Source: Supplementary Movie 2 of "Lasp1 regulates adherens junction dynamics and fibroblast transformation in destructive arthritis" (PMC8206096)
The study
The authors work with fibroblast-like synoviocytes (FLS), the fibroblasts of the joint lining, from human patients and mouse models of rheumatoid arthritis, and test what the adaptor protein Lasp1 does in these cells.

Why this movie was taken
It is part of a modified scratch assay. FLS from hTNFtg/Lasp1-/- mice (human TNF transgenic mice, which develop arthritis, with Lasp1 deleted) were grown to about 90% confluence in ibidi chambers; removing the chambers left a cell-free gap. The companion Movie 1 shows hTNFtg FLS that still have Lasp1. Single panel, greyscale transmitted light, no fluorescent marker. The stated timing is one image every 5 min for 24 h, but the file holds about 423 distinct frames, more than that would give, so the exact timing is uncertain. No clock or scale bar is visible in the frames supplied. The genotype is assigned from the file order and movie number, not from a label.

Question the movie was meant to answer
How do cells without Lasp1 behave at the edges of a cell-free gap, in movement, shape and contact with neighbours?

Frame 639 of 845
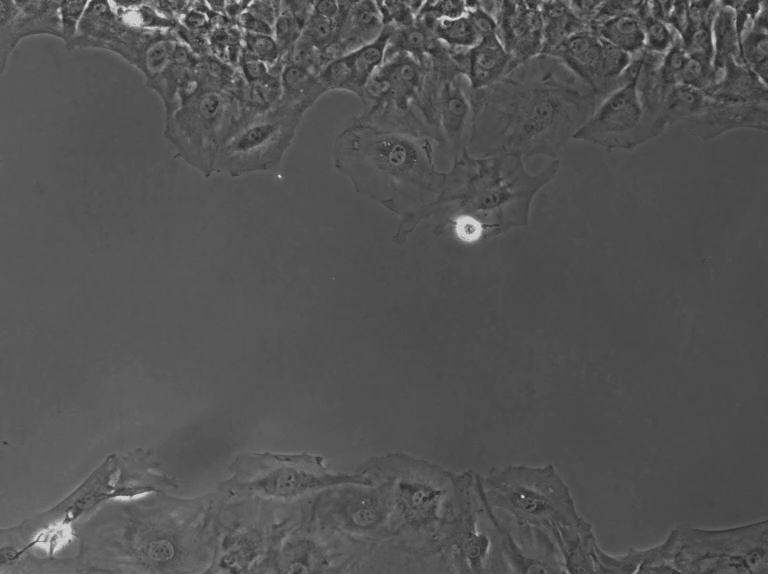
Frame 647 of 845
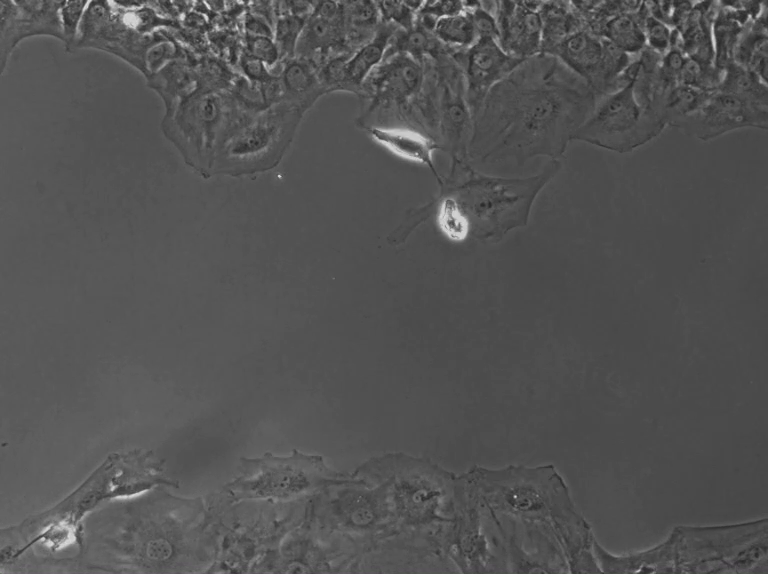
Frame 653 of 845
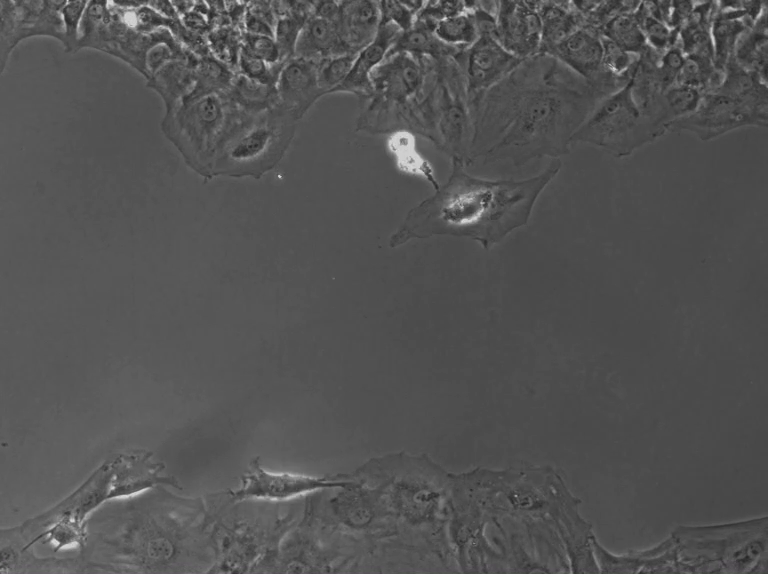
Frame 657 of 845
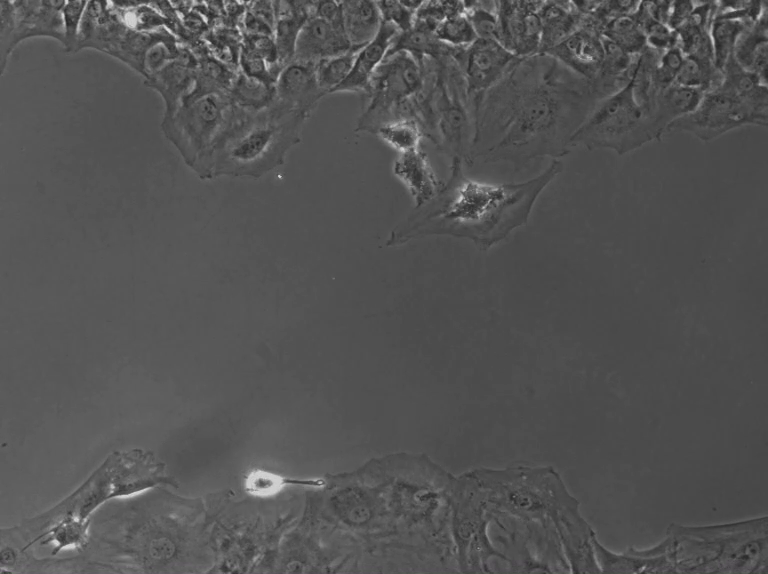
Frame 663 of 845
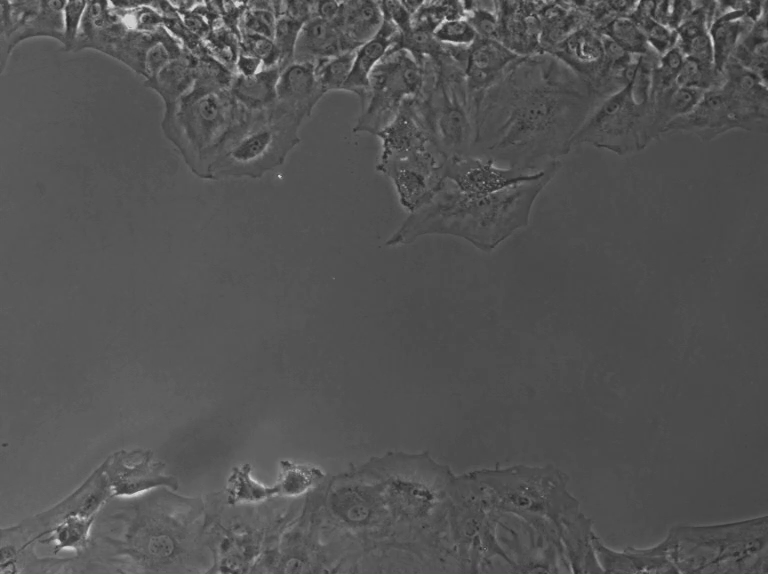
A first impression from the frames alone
A leader cell rounds up, respreads without a resolved furrow, and carries two persistent paired nuclei to the end. Seen: the leader becomes a refractile dark-centred sphere at 639 and lowers back beside its follower by 652-663 with no second daughter resolved. From about 724 two rimmed bodies with nucleolus-like spots lie side by side in its outline, clearest at 796-845. They stay paired while the cell changes from spindle to broad lamella. Inference: nuclear division without completed cytokinesis is more likely than fusion. The cell still extends a lamella at the group's edge, so two nuclei do not stop it protruding. Known: Lasp1 binds actin and cytokinesis needs cortical actin. The other border cells followed through rounding ended as two bodies, so a link to Lasp1 is only a hypothesis from one cell.

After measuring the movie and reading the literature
A front cell fails to split, stays binucleate
One single-nucleus joint-lining fibroblast at the front of a cell sheet lacking Lasp1 rounds up as if to divide, is not seen to split, flattens out again, and ends the movie at the front with two nuclei side by side.

First, the limits. This is one cell. Of six rounding events examined in the movie, three have a clear outcome: this leader stays one body with two nuclei, and two neighbours become two cells. The decisive tests, a DNA and a membrane marker, cannot be run on this file. Two of my measurements failed their controls: the waist score missed a visible furrow, and the nuclear-pair tracker also returned strong pairs on single nuclei. The case rests on images.

Those images are clear. The leader of the upper border has one oval nucleus with about three nucleoli at 535-575 and one rimmed body just before rounding. Between 637 and 639 it becomes a bright sphere. It lengthens to aspect ratio 1.56 with two uneven lobes at 647, and is compact again at 649 with one dark core. It settles on or beside its follower and respreads as one granular cell. Two nuclear rims are clear from about 707-713 and stay side by side to 845, including every image from 743 to 767. Meanwhile the cell turns from spindle to broad lamella and becomes foremost on its border. Source Data suggest 2 min per file frame, so the pair lasts about 4.5 h.

The two clean neighbours show a figure-eight and then separate bodies within a few images. The follower keeps its own nucleus, which argues against fusion, and no hidden daughter was found. I give about 80% to failed cytokinesis. Whether a furrow began and regressed is untested.

One result cuts against a tidy contrast. A lower-left cell that I first counted as dividing normally pinches at 631-633, then compacts, and two dark bodies stay in contact to 717. It may be another failure, or touching daughters; equally it shows that daughters might stay together here. I leave it unresolved, with two other overlapped events.

Nothing here tests Lasp1. Movie 1 offers 1 of 1 scorable edge division, normal; the rest is too dense. The paper reports no such event in the text, Fig. 3, supplement or Source Data passages read. Its proliferation assay measures DNA and would not reveal failed cytokinesis (inference).

Primary mouse embryonic fibroblasts do this spontaneously, close to 30% binucleate by passage 5, and these cells were used at passages 3-5. So this is a real-looking single event of a known kind. What is left as new is only that this binucleate synovial fibroblast keeps the front place at the gap.

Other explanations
1) Two overlapping daughters with an unseen border (about 10%). For: flat cells overlap here, membranes are faint, and the lower-left cell's two dark bodies also stay in contact for many images. Against: the leader's nuclei stay together from about 709 to 845 (roughly 4.5 h at 2 min per file frame) while the cell goes from spindle to broad lamella and moves; the two clearly dividing neighbours part within 1-4 images.
2) Fusion of the rounded leader with the follower or a sister (about 4%). For: it lands on the follower at 649-661. Against: the follower keeps its own nucleus and stays separate.
3) Binucleate before rounding (about 3%). Against: one oval nucleus at 535-575. Two nucleoli at 601-621 could mislead if viewed alone.
4) Mitotic slippage giving a lobed or fragmented nucleus (about 2%). Against: two equal rims, short rounding, elongation before respreading.
5) Compression or focus artefact (under 1%). Against: persists across many images while nearby nuclei look single.

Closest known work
Nearest: PMC13147676 (opened): primary mouse embryonic fibroblasts become binucleate spontaneously, close to 30% by passage 5; over 80% of genome-doubling events are cytokinesis failure by live imaging. Same: low-passage primary mouse fibroblasts, failed division seen live. Different: embryonic cells, no gap, no Lasp1 loss or TNF. Left as new: one such event in a synovial fibroblast that is at the front of a gap and stays there.
PMC4505553 (opened): subcutaneous fibroblasts in skin wounds of phosphovimentin-mutant mice fail cytokinesis and become binucleate. Different: in vivo, vimentin mutation, not followed as leaders.
PMC3873298 (opened): Lasp1 promotes G2/M transition in oral cancer cells; the returned passages did not concern cytokinesis failure or binucleation.
Abstract only: PMC2359999 (Lasp1 siRNA, G2/M arrest); PMC11090133 (hepatocyte furrow regression); PMC4751386 (osteoclast incomplete cytokinesis).
From memory, untested: multinucleate leader cells in zebrafish epicardium; my search did not find those papers.

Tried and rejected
Waist score for furrows: missed a visible furrow at 659, dropped. Ring-filter tracker as proof of two nuclei: forced to return pairs and not specific on nine single-nucleus controls by score ratio. Bright-blob list for mitosis counts: in Movie 1 dominated by persistently bright cells, so no rate. Counting the lower-left cell as a clear normal division, as in my first draft: withdrawn after following it to 717. Counting binucleate cells in the dense sheets: pairs cannot be assigned to one cell. Hidden daughter of the leader searched at every distinct image from 645 to 723: none found; dark stellate patches below the follower's nucleus have no nuclear rim.

